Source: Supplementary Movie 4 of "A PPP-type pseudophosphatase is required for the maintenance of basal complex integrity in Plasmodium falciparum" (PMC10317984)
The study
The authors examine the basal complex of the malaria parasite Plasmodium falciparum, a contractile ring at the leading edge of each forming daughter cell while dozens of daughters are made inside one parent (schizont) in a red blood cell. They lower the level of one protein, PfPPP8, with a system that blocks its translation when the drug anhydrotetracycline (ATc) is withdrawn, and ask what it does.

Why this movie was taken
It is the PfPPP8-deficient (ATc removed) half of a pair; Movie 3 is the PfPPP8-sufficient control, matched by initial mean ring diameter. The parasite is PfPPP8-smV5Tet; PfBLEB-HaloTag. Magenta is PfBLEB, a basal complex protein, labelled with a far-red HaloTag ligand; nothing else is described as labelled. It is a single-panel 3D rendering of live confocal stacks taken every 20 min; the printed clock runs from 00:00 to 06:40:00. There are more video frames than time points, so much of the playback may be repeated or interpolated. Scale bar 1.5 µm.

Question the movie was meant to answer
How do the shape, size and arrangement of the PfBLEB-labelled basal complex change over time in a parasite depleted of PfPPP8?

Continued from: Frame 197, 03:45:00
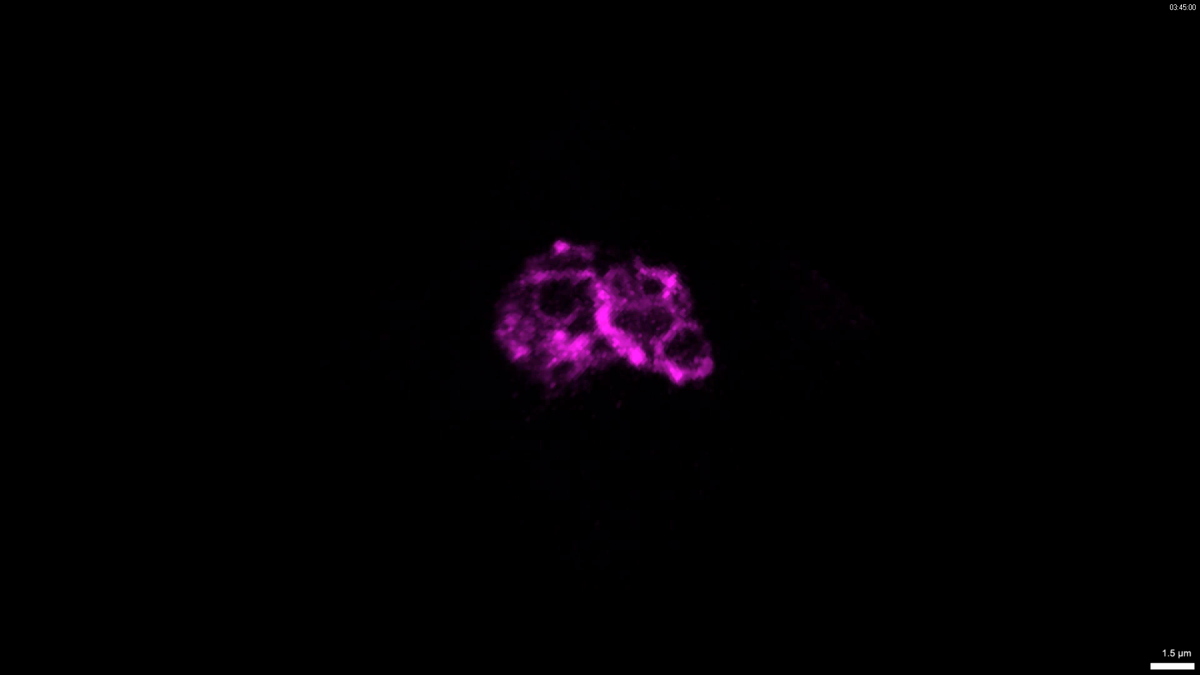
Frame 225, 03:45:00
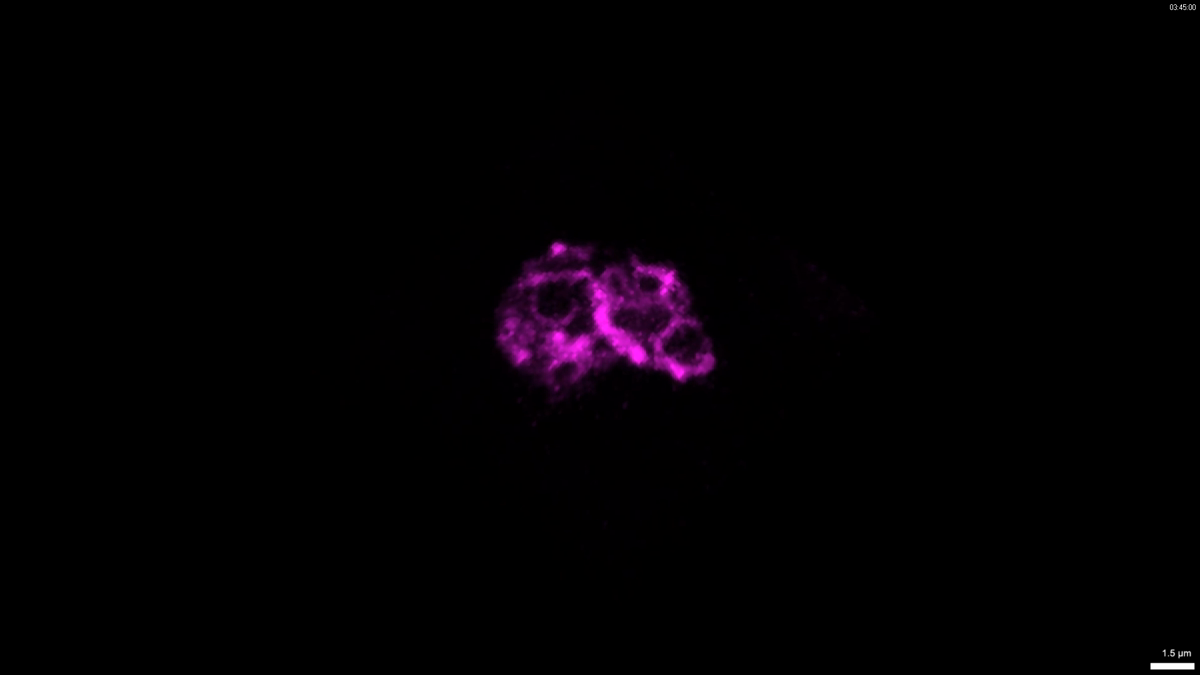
The basal complexes have not advanced: the clock still reads 3:45, and the slight flattening of the schizont fits a small tilt of this one stack, so no ring has constricted.

The ring at the lobe tip keeps a continuous PfBLEB border and a dark centre, as does the large ring in the other half, so both are probably real, open complexes. The oblong opening between the tip ring and the curved band is less certain. It stays hazy inside, and the band and the tip ring supply much of its border, so it may be a space between complexes rather than one over-expanded ring. The band remains thick and unbroken, which supports a wall of crowded or joined complexes, but the tilt is too small to tell which.

What I called a gap below the lower clumps is nearly enclosed by PfBLEB, so it may instead be a small ring, which would widen the range of ring sizes.

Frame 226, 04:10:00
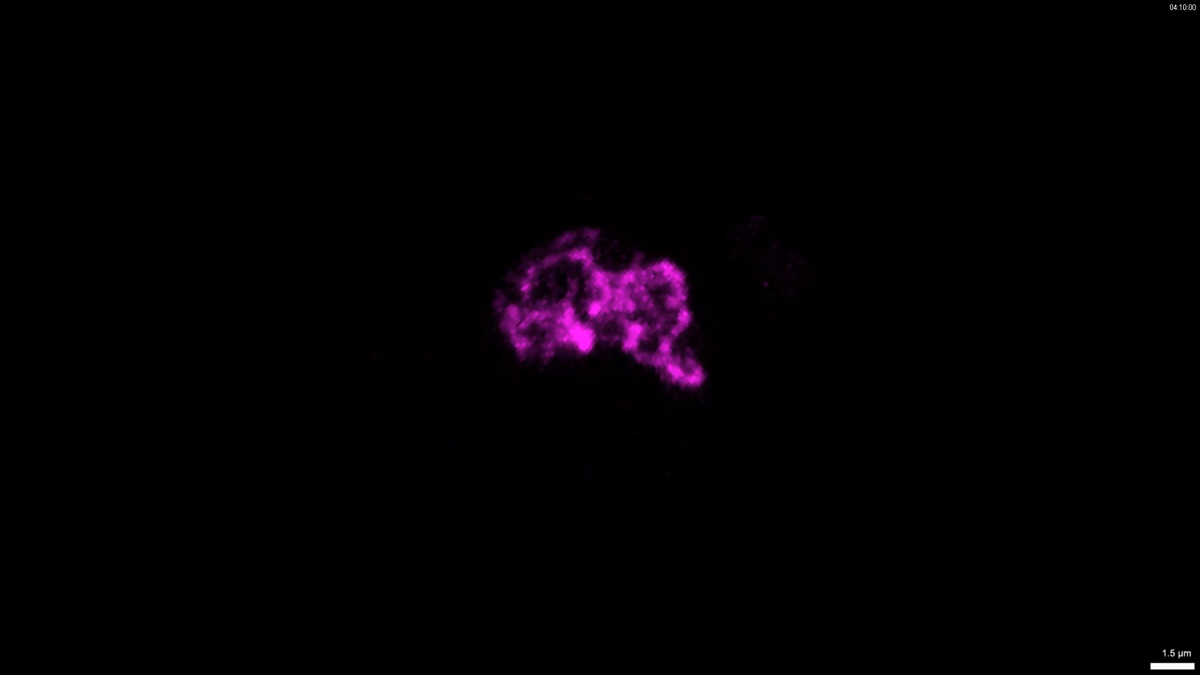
The basal complexes are still not closing together: the large PfBLEB ring in the rounder half of the schizont stays open, about 1.8 by 1.5 µm, while outlines toward the lobe have become smaller and less regular. The rounded tip ring of 3:45 is replaced by a narrow outline, roughly 1.2 by 0.8 µm, with only a slim opening. That complex could be contracting alone, but the tip also looked narrow at 2:55 before a round ring appeared, so turning is at least as likely.

The thick curved band has given way to a grainy mesh between the halves, so it was probably crowded, edge-on rings rather than a lasting wall as I suggested. PfBLEB has gathered into a bright clump beside the lower notch, perhaps a ring seen edge-on or a collapsed one.

The waist, about 2 µm across, remains bridged by PfBLEB, so the halves have not visibly separated. Persistently unequal rings fit poor size control without PfPPP8.

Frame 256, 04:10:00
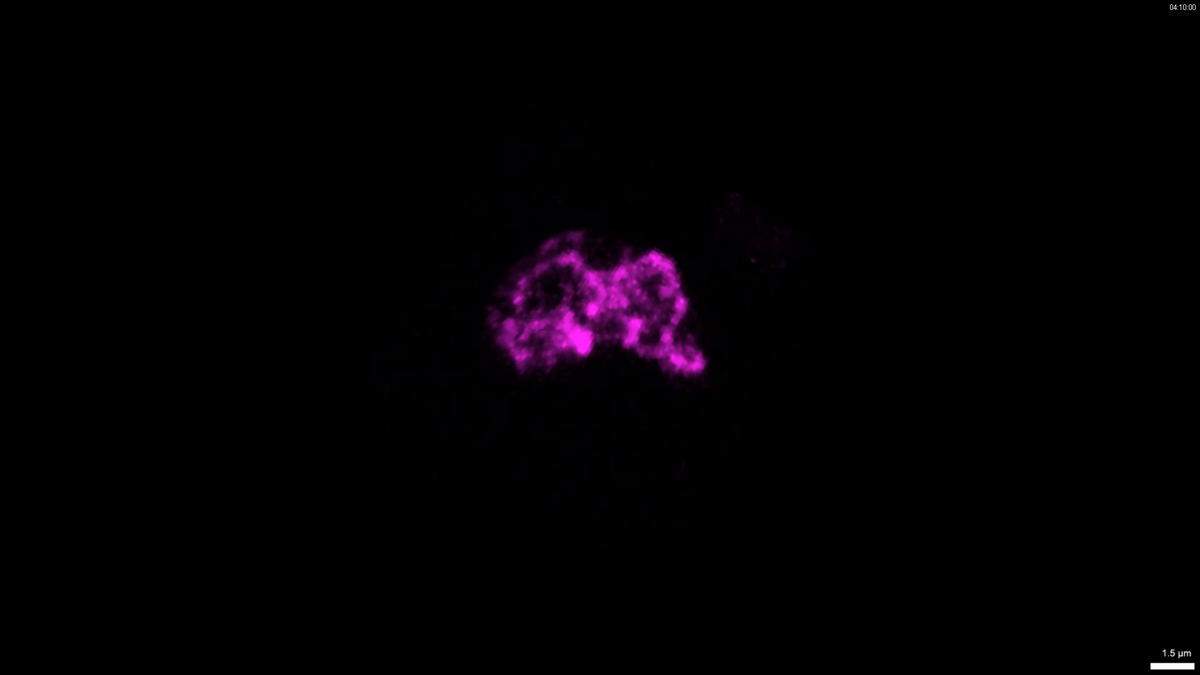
The basal complexes have not advanced: the clock still reads 4:10, and the schizont's slight flattening fits a small tilt of this one stack rather than contraction.

The large PfBLEB ring in the rounder half keeps its dark centre, so it is probably a truly open complex. At the lobe tip, the slim opening shrinks almost to nothing as the view turns. Its narrowness therefore depends partly on angle, which further weakens the idea that this complex is contracting alone. Just inside the tip, a smaller opening of about 0.7 µm keeps its border, so small and large complexes probably do coexist, as uneven ring growth without PfPPP8 would predict.

The bright clump beside the lower notch stays compact and shows no opening. PfBLEB is probably dense there, but so small a tilt cannot separate a collapsed ring from overlapping edge-on ones. The grainy mesh still bridges the two halves, so the schizont remains undivided in this label.

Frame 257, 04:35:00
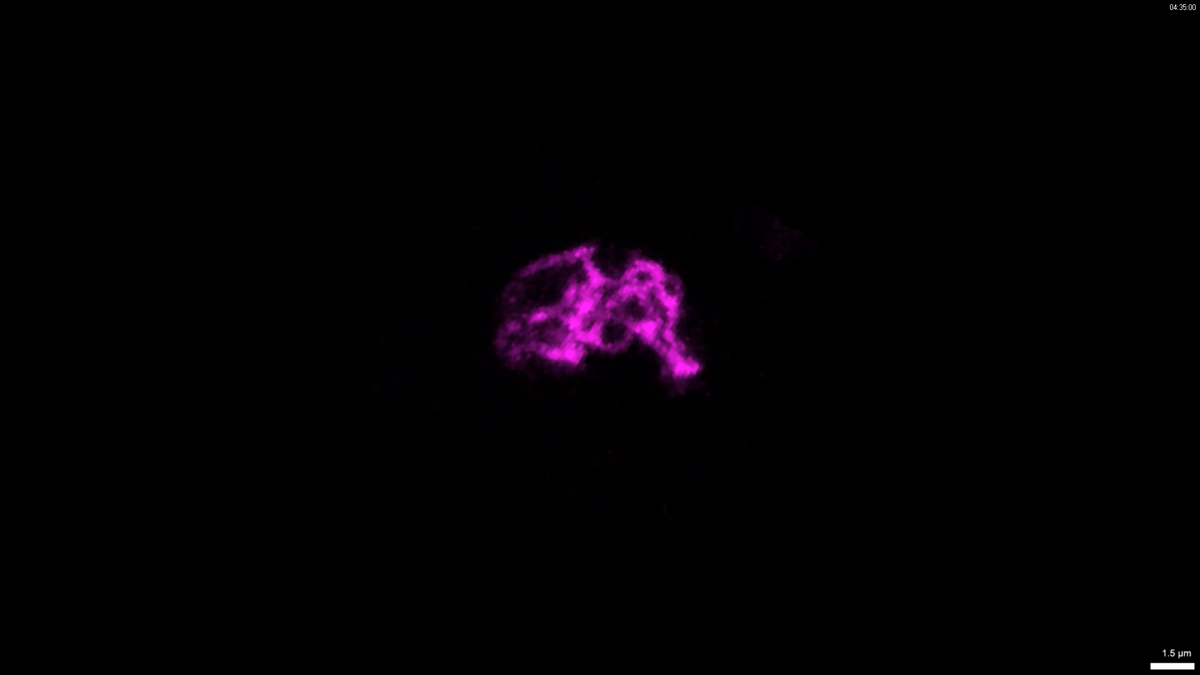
The basal complexes are becoming more unequal rather than closing together. In the rounder half of the schizont, the large PfBLEB outline now encloses about 2 by 1.3 µm, with a thin outer wall that fades on one side. In the other half, several openings of only about 0.5 to 0.8 µm have become distinct, and a rounded ring about 1.3 µm across spans the lower notch. This mixture fits rings without PfPPP8 widening unevenly, although the large outline could still be joined neighbours, and the small ones could be tilted or contracting individually.

A thick PfBLEB band again runs between the halves from the upper notch, so I dismissed a lasting wall too readily at 4:10. It probably marks a persistent contact zone between complexes. The clump beside the lower notch has spread into a short band, which argues against a stably collapsed ring. The lobe tip tapers to a bright end without a clear opening, from local constriction or an edge-on view, but stays connected.

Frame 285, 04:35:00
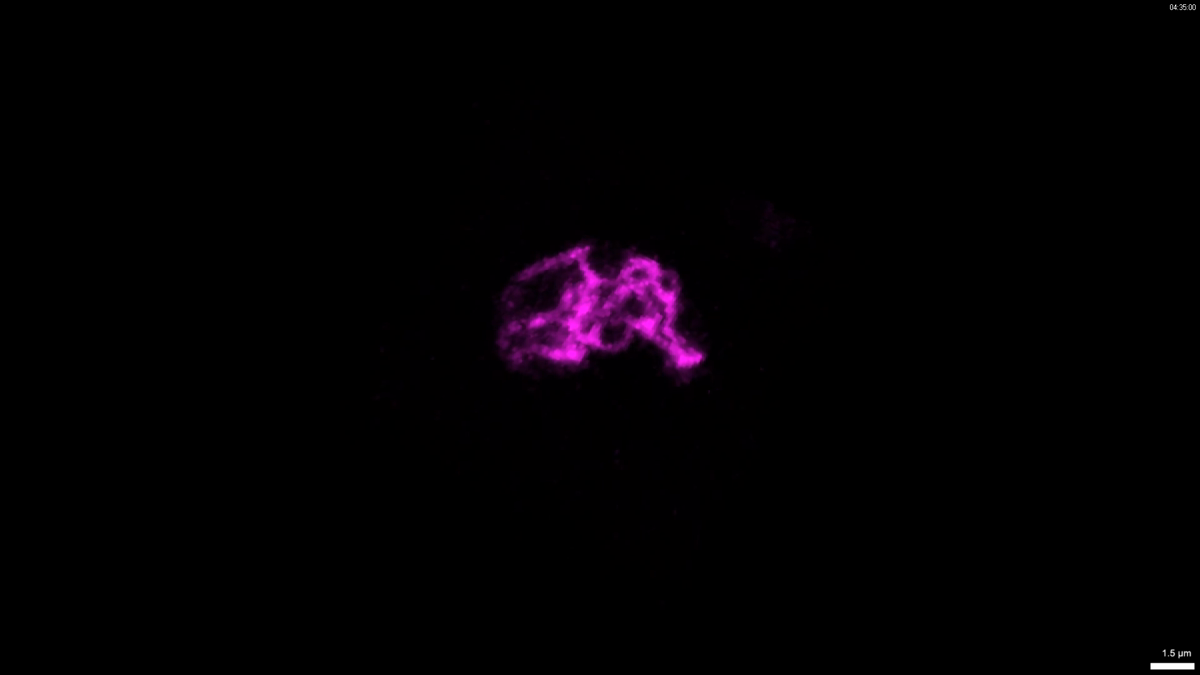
The basal complexes have not advanced: the clock still reads 4:35, and the slight flattening and the lift of the lobe tip fit this one stack being tilted and tilted back, so no ring has constricted.

The ring at the lower notch and the small ones in the lobed half keep their PfBLEB borders and dark centres, as does the large opening in the rounder half. Small and large openings therefore probably coexist at different places in this schizont, as expected if rings widen unevenly without PfPPP8, though the large one could still be joined neighbours. The band from the upper notch also stays continuous, but the tilt is too small to show whether it is one wall or rings stacked in depth.

Along the narrow part of the lobe, PfBLEB seems to run as two close strands with a slim gap. That favours an elongated or obliquely viewed complex over local constriction there, although the bright tip itself remains unresolved.

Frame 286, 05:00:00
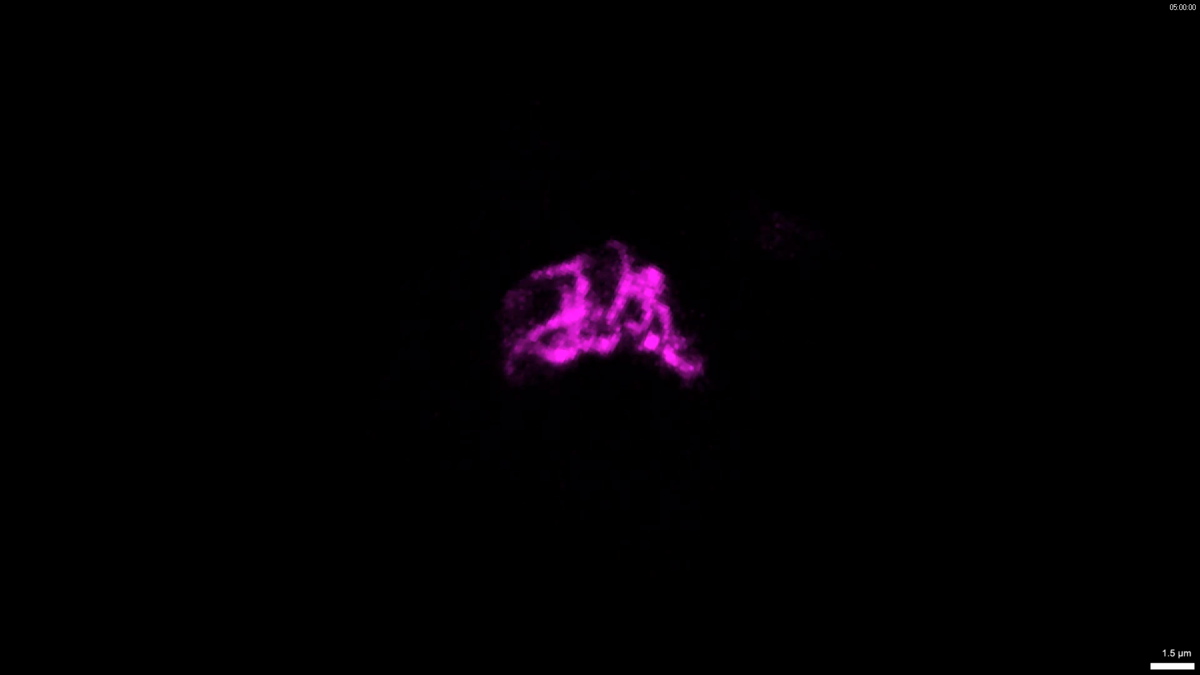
The basal complexes in the lobed half are losing their clear ring shape as PfBLEB condenses into thicker structures, while the large one in the rounder half stays open. The labelled area has fallen to about 20 µm², from about 22 µm² at 4:35 and 24.5 µm² at 4:10, with almost the same total signal, so label is being gathered rather than lost. The notch ring and the small ring near the top of the lobed half are no longer distinct. PfBLEB there now lies in thick strands, a dense clump and one compact focus about 0.5 µm across, with only a few openings of roughly 0.6 µm left between them.

The focus is a candidate for a ring that has contracted or collapsed, and the strands could be rings flattened or broken without PfPPP8. Edge-on viewing after the schizont turned could look similar.

The band from the upper notch persists as the thick inner wall of the large outline, whose outer wall remains faint. This supports a lasting contact zone and an uneven spread of PfBLEB around that complex. A dim gap now separates the band from a curved strand of the lobed half above, but PfBLEB still bridges them below, so division is not shown.

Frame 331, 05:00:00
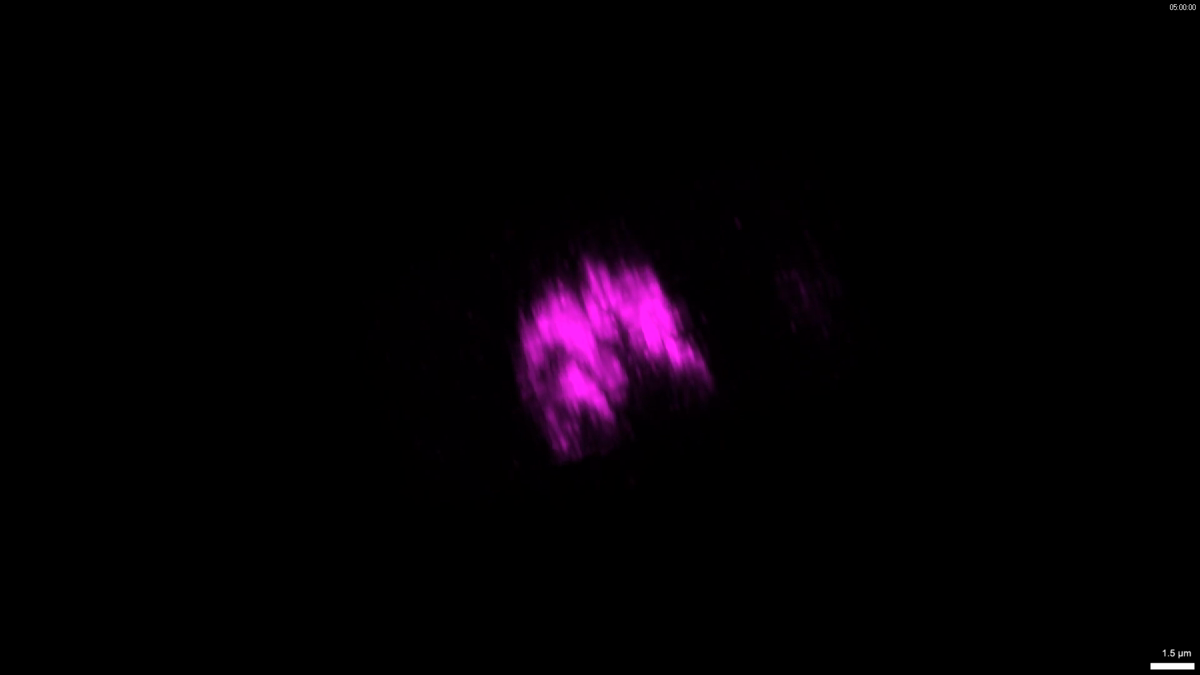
The basal complexes have not advanced: the clock stays at 5:00, and the schizont's apparent lengthening into streaked masses comes from turning this one stack steeply toward its poorly resolved depth axis. It is neither growth nor a sudden loss of rings.

The turn does test earlier readings. The large PfBLEB-bordered opening in the rounder half narrows but stays dark through the first part of the turn, so it is probably a real space, then blurs out. The compact focus in the lobed half draws out into a streak. That could be a ring or wall standing on edge, but a small contracted ring blurred in depth would look the same, so it remains only a candidate for closure.

The cleft between the halves persists as the view turns, so the complexes probably do lie in two partly separate groups. PfBLEB still appears to bridge them at mid-height, though blur could fill a narrow gap, and completed division is not shown.

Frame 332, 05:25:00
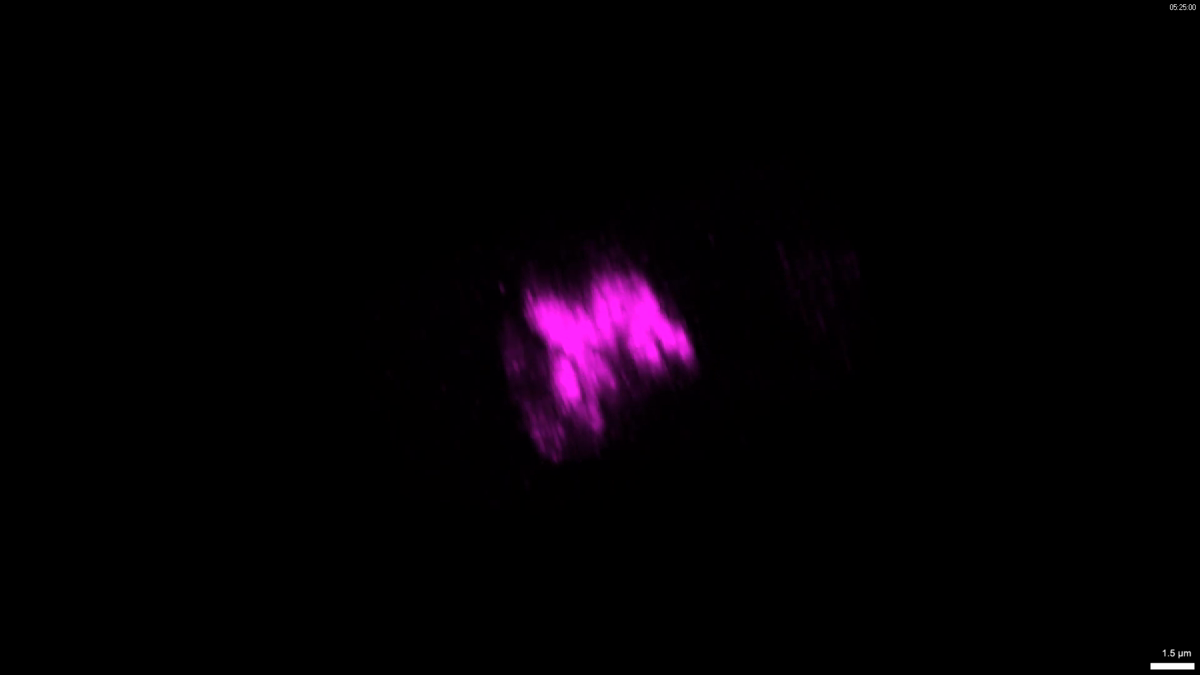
The basal complexes are redistributing: PfBLEB is now concentrated in fewer, denser masses, while one flank of the schizont has faded to a thin, dim wall. From this same side view at 5:00, that flank was nearly continuous with the bright material beside it. Now a dark space roughly 1 µm wide lies between them. This is probably the large complex in the rounder half, whose outer wall was already faint when seen face-on. Without PfPPP8, a ring might thin on one side as it over-expands, but a small turn of the schizont could deepen the same gap.

The cleft between the two groups is filled by PfBLEB at mid-height, but blur along the depth axis could bridge a narrow gap, so its loss is not shown. The labelled region spans about the same width as before, though that span includes the dim flank and cannot rule out condensation of the rest. Viewed this close to the depth axis, the dense masses could be crowded, collapsed or edge-on rings, so closure of individual complexes cannot be judged.

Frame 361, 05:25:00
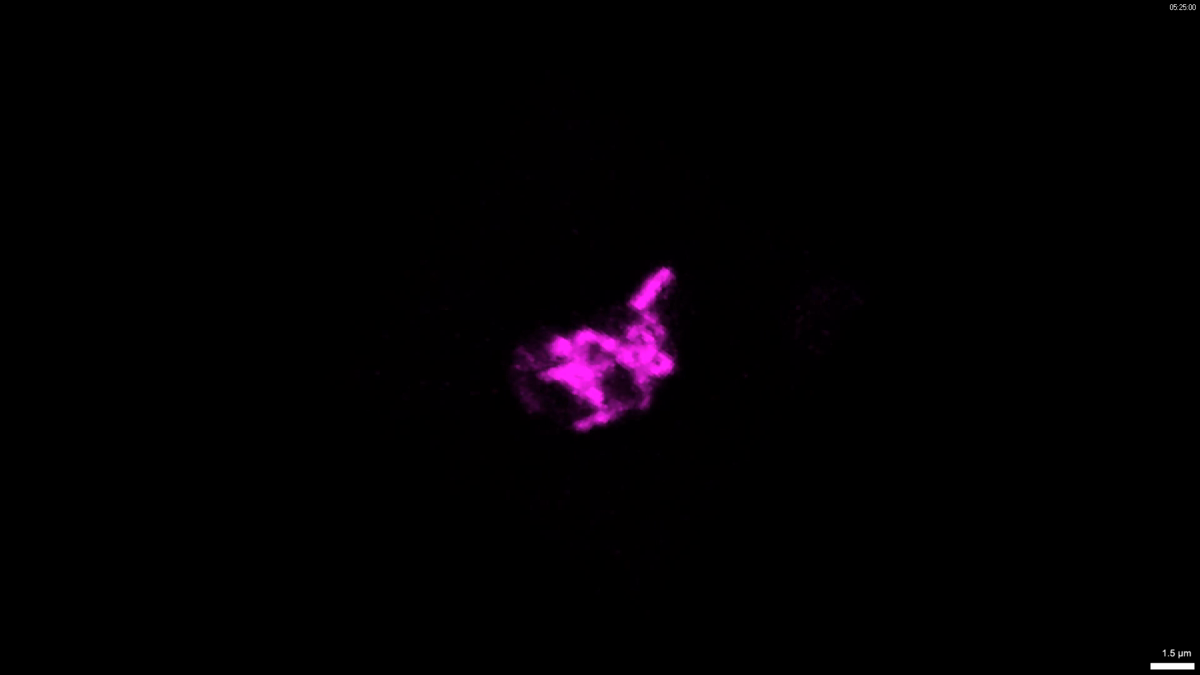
The clock still reads 5:25, so the sharpening within this note comes from turning the same stack past its poorly resolved side. The view now shows the opposite face of the schizont, close to a mirror image of 5:00. The basal complexes can therefore be matched: the dim flank is the faint outer wall of the large outline in the rounder half, the thick slanting wall is the band, and the projecting bar is the lobe tip, not a new structure.

The turn resolves the dense masses into open outlines: one about 1.3 µm across near the centre and several of only 0.5 to 0.8 µm beside it. The central opening lies where the dim gap separated the band from the lobed half, so it may be a space between the two groups rather than one ring. Unequal openings still coexist.

Compared with 5:00 face-on, PfBLEB covers less area, about 17 against 20 µm², with nearly the same total signal, so condensation has continued. The lobe tip has become a straight bar about 1.8 by 0.5 µm, joined by fainter PfBLEB. It broadened into a block from the side, so it is probably a ring or wall standing on edge, exaggerated by axial blur; a flattened complex is also possible, and it does not show a daughter separating.

